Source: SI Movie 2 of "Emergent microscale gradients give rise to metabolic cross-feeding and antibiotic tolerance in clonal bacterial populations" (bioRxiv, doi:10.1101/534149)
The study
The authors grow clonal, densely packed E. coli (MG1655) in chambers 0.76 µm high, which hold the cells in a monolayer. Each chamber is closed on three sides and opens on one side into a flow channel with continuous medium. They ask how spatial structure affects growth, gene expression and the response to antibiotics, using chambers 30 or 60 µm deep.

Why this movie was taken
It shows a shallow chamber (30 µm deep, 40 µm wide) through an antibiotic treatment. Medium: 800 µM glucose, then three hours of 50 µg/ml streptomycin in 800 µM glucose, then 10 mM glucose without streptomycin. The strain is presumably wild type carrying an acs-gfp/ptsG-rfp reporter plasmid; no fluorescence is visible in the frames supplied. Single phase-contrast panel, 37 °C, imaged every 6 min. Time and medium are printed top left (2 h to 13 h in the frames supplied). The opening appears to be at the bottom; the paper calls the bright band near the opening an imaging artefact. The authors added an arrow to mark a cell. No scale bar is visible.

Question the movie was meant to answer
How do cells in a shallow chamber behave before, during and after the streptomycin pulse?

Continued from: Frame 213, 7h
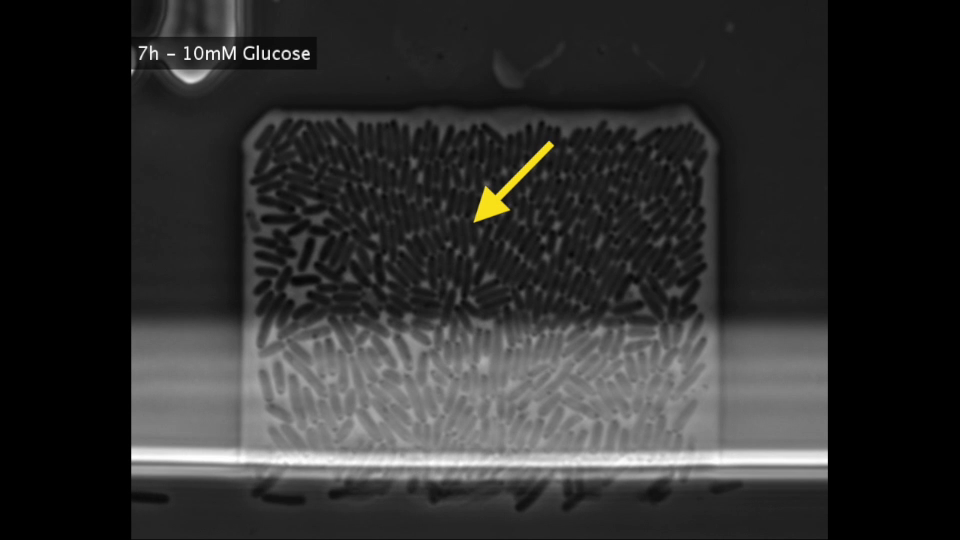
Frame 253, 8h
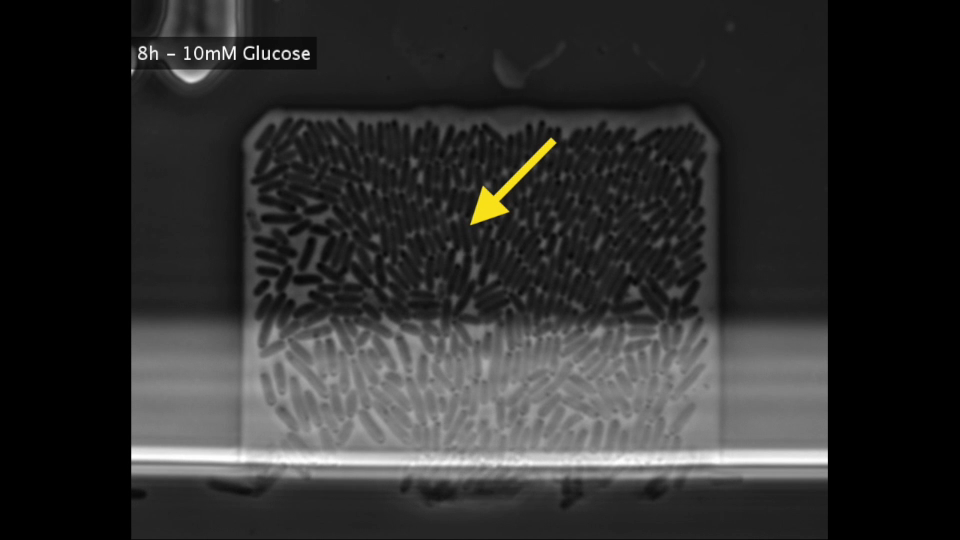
The marked cell grows steadily and divides, the first division since the drug was withdrawn. Its rear pole stays in its row while its front pole drives toward the opening. It lengthens from about 3 to almost 6 µm, doubling in roughly 75 minutes, then pinches near its middle and separates into two at the end of the interval, about two and a half hours after streptomycin ended. Completing a division means it can again make wall, septum and proteins in quantity. Division at nearly 6 µm, more than twice its starting length, suggests elongation recovered before division did, though ample glucose also favours long cells.

The cell works as a wedge: rods ahead of it creep toward the opening, fan apart and turn, some ending crosswise, and slender gaps open along its flanks. Its row-mates, the rows at the closed end and the plump rods along the left wall barely move. Recovery thus starts from a single cell here, not from a group.

One short rod just ahead and to the left gradually fades to a pale outline, probably losing its contents, so some arrested cells do seem to be dying. At the mouth, the left side loosens and flow removes some exposed rods.

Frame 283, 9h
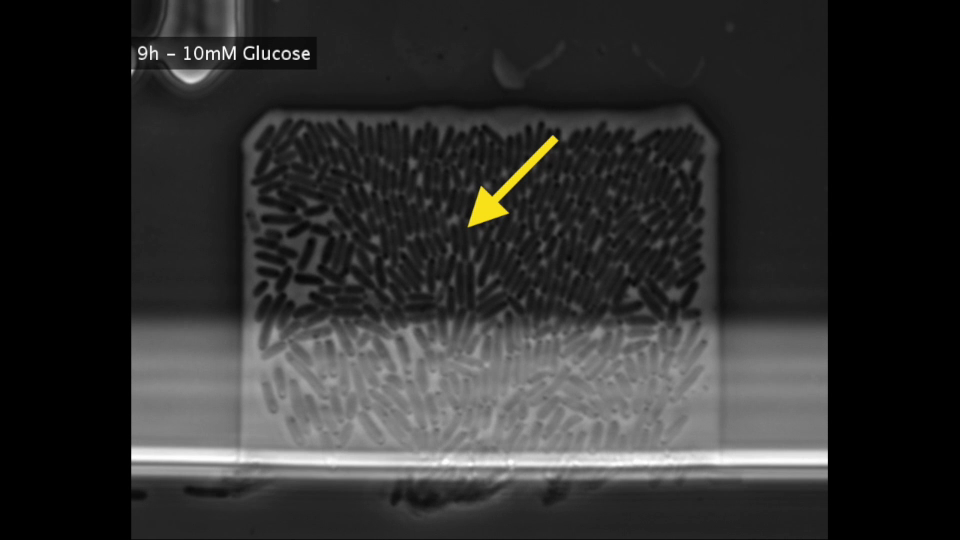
The recovered cell is founding a lineage: its two daughters both elongate, and the one nearer the closed end divides again about forty minutes after its birth. That is faster than the first cycle after the drug, so the daughters have probably restored more of their protein synthesis, or diluted more drug, than their mother had at first. By the end two long descendants, about 4 µm each, lie side by side and point toward the opening.

They drive a wedge through arrested neighbours. Ahead of them rods fan apart, the bright gap among the central front cells closes, and some cells there are turned crosswise. The heap outside the middle of the mouth thickens, probably with displaced cells, while flow clears exposed rods to its right.

Most of the movement is confined to a file about 4 µm wide running from the lineage toward the mouth. Closed-end rows and the plump rods at the left wall hardly move despite abundant glucose, so recovery remains limited to one cell's descendants; the immobile cells may be dead or delayed.

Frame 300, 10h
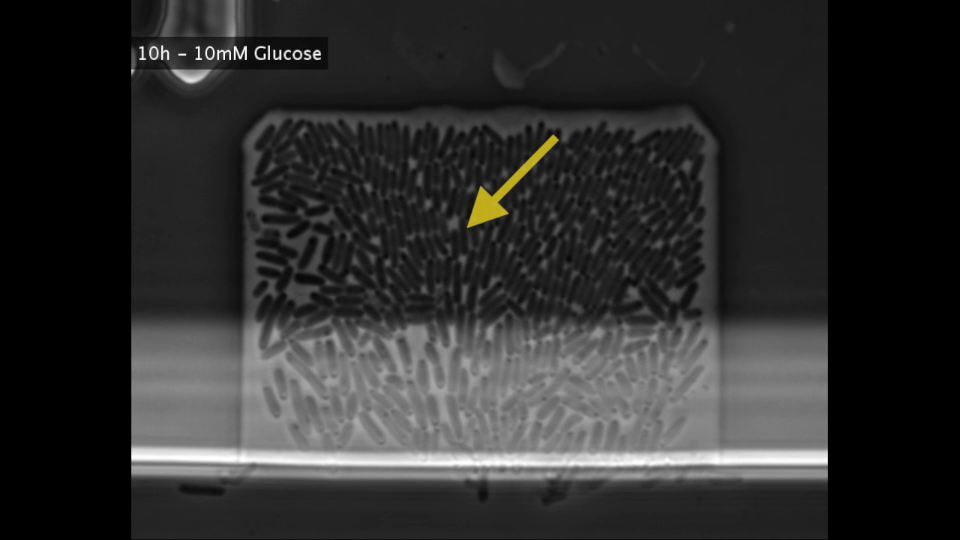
The regrowing lineage keeps dividing and pushes a continuous file of cells to the mouth through neighbours that remain arrested. Flow first strips the heap from outside the central mouth, which removes resistance ahead. The two long descendants that lay side by side then each end as shorter rods set end to end, and the descendant behind them also divides, so the single survivor has become at least five cells less than four hours after the drug was withdrawn.

The crosswise cells in front of them tilt, line up with the file and are carried forward. By the end aligned rods span the centre, and a cell newly protrudes into the channel. The cells nearest the mouth in this file are mostly displaced arrested cells, with the growing ones behind.

Gaps also open beside the arrow and left of the advancing file, where front rods are drawn outward, so sliding adds to the advance. The closed-end rows and plump left-wall rods stay put despite plentiful glucose. The lineage thus gains space by expelling neighbours that may be dead or still blocked.

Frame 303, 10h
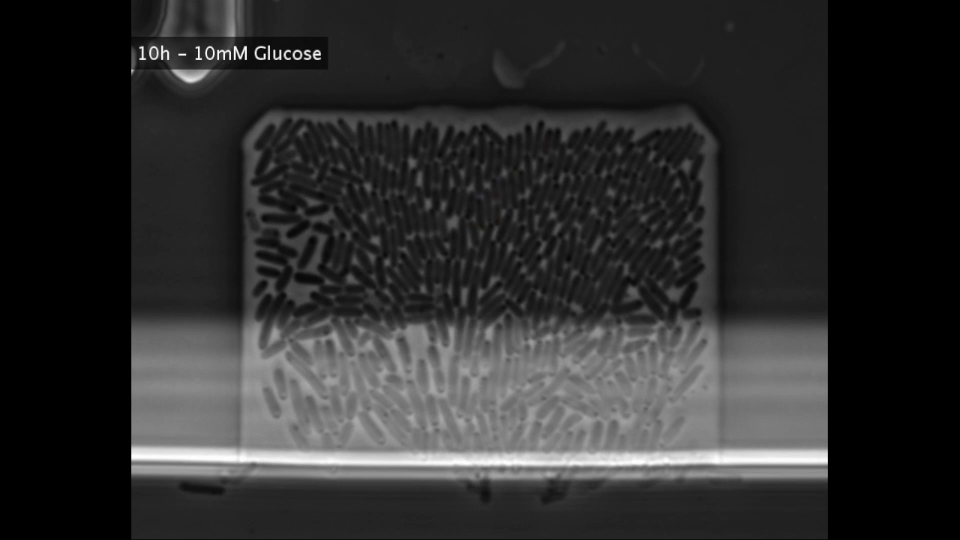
The regrowing lineage makes only a small advance in the single six-minute step shown, with the rest of the chamber still. Rods at mid-depth in the file shift by only a fraction of a tenth of a micrometre and realign slightly, while those nearer the mouth move about 0.2 µm. The cell protruding from the central mouth stays lodged beside its neighbours, only tilting a little.

This is about what steady elongation would give: a cell doubling once an hour lengthens by only about 7% in six minutes. Steps this small occur among larger ones throughout the regrowth, so it does not show that growth has slowed, and nothing here separates elongation from settling.

The gap on the left of the front, the closed-end rows and the plump left-wall rods are unchanged, so their cells show no recovery despite about four hours without drug.

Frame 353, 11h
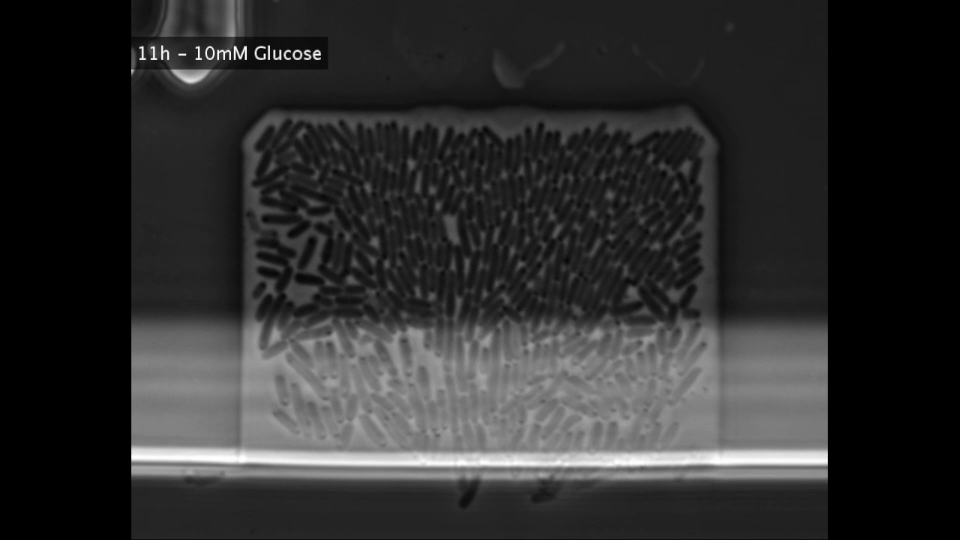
The regrowing lineage now works like a conveyor: cells advance along the centre at up to about 4 µm per hour, reach the mouth and are removed by flow, while the file stays filled. Cells gather outside the central mouth and are swept off, then new ones emerge, with one protruding by the end. The file itself becomes straighter, with long rods lined up end to end where tilted rods stood before. Many of the cells discharged are probably arrested ones that lay between the lineage and the exit.

A gap just behind it, near the site marked earlier, lengthens to roughly one rod, so some of the advance is still sliding. That small opening cannot account for the repeated output, and the sustained advance must be fed by elongation and division within the file.

Rods left of the file are dragged or jostled slightly, and the large gap beside it persists. Closed-end and left-wall cells still do not recover despite ample glucose. One survivor's descendants are thus clearing a lane about 4 µm wide in a 40 µm chamber and have not yet replaced the arrested majority.

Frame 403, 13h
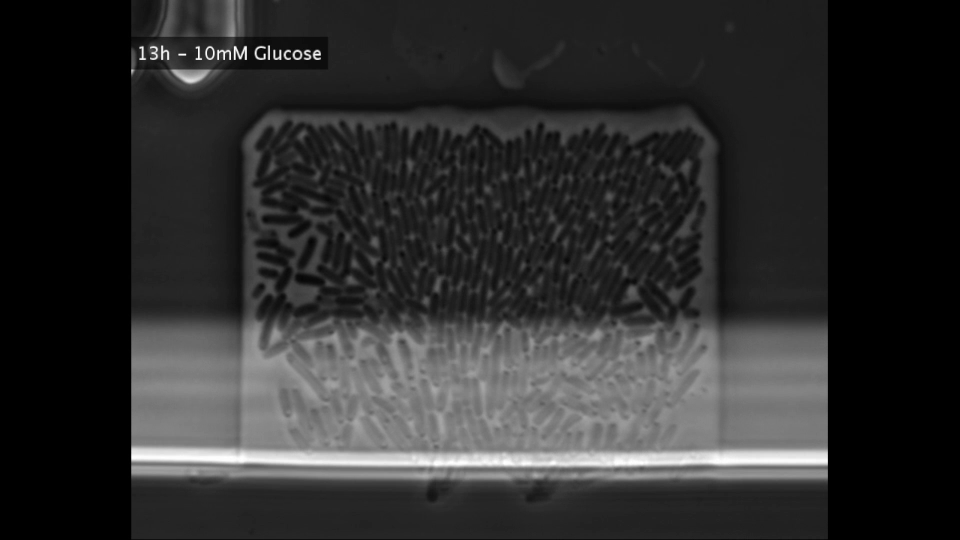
The regrowing lineage is now widening its lane as well as feeding it forward. At mid-depth the moving file broadens to nearly 5 µm. The rod-length gap near the marked site is filled early by growing rods, and a second opening appears within the file closer to the mouth before advancing rods fill it too. The cells just behind the lineage are nudged slightly back toward the closed end, so growth pushes in both directions. The long-standing space left of the file shrinks as rods spread into it and press the front cells beside it sideways. Cells reach the mouth and disappear several times, with the exit point moving left, while the interior becomes fuller. Sliding would only relocate empty space, so this output is fed by growth, and in the file a long rod gives way to shorter ones end to end, as division would leave them.

Beside the lane, a few slim rods near the marked site gradually turn pale, leaving only a dark spot sharp, as if arrested cells there are losing their contents. Plump left-wall rods and most closed-end cells still hold their places, showing no recovery despite hours in abundant glucose. The lineage is probably replacing mainly the cells between itself and the exit, while arrested or dead cells elsewhere stay lodged out of its path.

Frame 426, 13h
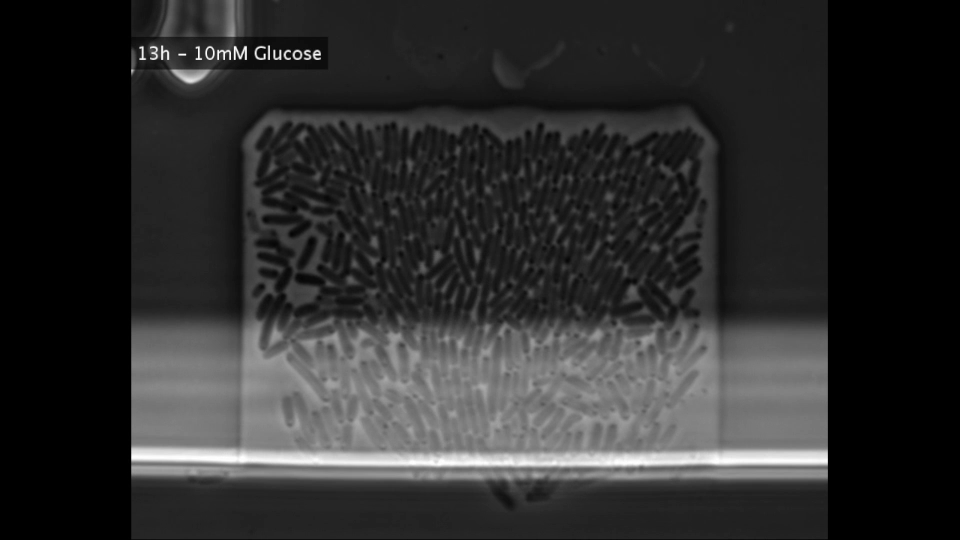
The regrowing lineage keeps its lane packed while repeatedly discharging cells, as continued elongation and division would. Left of centre at the mouth, exposed rods lean along the wall and vanish, others emerge and are cleared, and a new pair protrudes near the middle by the end. No gap comparable to this output opens behind them. One cell just right of centre stays lodged throughout, so flow does not strip every exposed rod equally.

Inside the lane, rods at mid-depth that were ranked end to end tilt progressively into an oblique fan, while those nearer the mouth stay aligned. The file is probably buckling, because growth behind pushes harder than cells ahead can slide out; small spaces around the fan mean jostling also contributes. Cells on its left front are nudged slightly.

Plump left-wall rods, most closed-end cells and those around the triangular gap still hold their places. Survivors are thus replacing the population along the exit path first; whether the immobile cells are dead remains unresolved.

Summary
Clonal E. coli form a crowded monolayer fed through one open side. At 2h, small, slim, motionless cells at the back and longer, shifting ones at the front fit a glucose gradient. From about 2.4h the interior also begins to expand, slides toward the opening and fills the loose left-hand pocket.

Streptomycin (3h to about 6h) does not stop this at once. For the first hour the deep half gains about a fifth of its area per hour, more than before the drug. Expansion halves just after 4h, is nearly gone by 5h and is undetectable by 6h, as expected when mistranslation and blocked ribosomes halt protein synthesis. Most cells remain intact rods; one at the left wall collapses.

After the switch to drug-free 10 mM glucose, one interior cell restarts. It visibly elongates from about 7h, divides at about 8.6h, and its descendants divide again within the next hour and a half. From 10h to 13h this lineage pushes a lane to the mouth, widens it and discharges cells repeatedly. Elsewhere no cell visibly recovers.

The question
The movie answers it well for behaviour. Before treatment, the population refills and sheds cells (2h to 3h). During the pulse it grows on for about an hour, slows, then arrests, without widespread lysis or filamentation (3h to 6h). Afterwards almost all cells stay inert for over seven hours, while a single marked cell resumes elongation within about an hour, divides after two and a half, and founds the only visible regrowth.

Two things remain open: whether the immobile cells are dead or dormant, although a few near the lane turn pale as if losing their contents, and why this one cell survived. No fluorescence shows its metabolic state. Protection by slow growth is plausible, but one chamber cannot establish it.

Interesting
1. Interior cells grew before and during the pulse: their rows spread from about 2.1 µm apart at 2.4h to 3.1 µm at 5h. The onset precedes the drug and coincides with loosening at the front, so more glucose may already have reached the back, with poisoned front cells perhaps adding to it later. Such growth could raise drug uptake and undermine protection. Sure of the growth, unsure of the cause. Test: segment cells by depth over time, with a glucose-responsive reporter.

2. The survivor lay at intermediate depth in a row of similar slim cells that never recovered, and the deepest cells stayed inert too. Depth alone therefore does not predict recovery in this shallow chamber; chance differences in drug uptake or ribosome state may matter. In the authors' 60 µm chamber, by contrast, most cells at the back survive. Sure of the pattern here, but it is a single event. Test: map survivors across many chambers, add a viability dye, and retest descendants for resistance.

3. Small dark spots appear near the ends of many interior rods from late in the 3h hour, multiply until 6h and then persist in the arrested cells. These could be aggregates of mistranslated protein, known in streptomycin-treated E. coli and enriched at old poles (PMC6147132). The timing is clear, the identity is not. Test: tag the aggregate marker IbpA and compare arrested with regrowing cells.

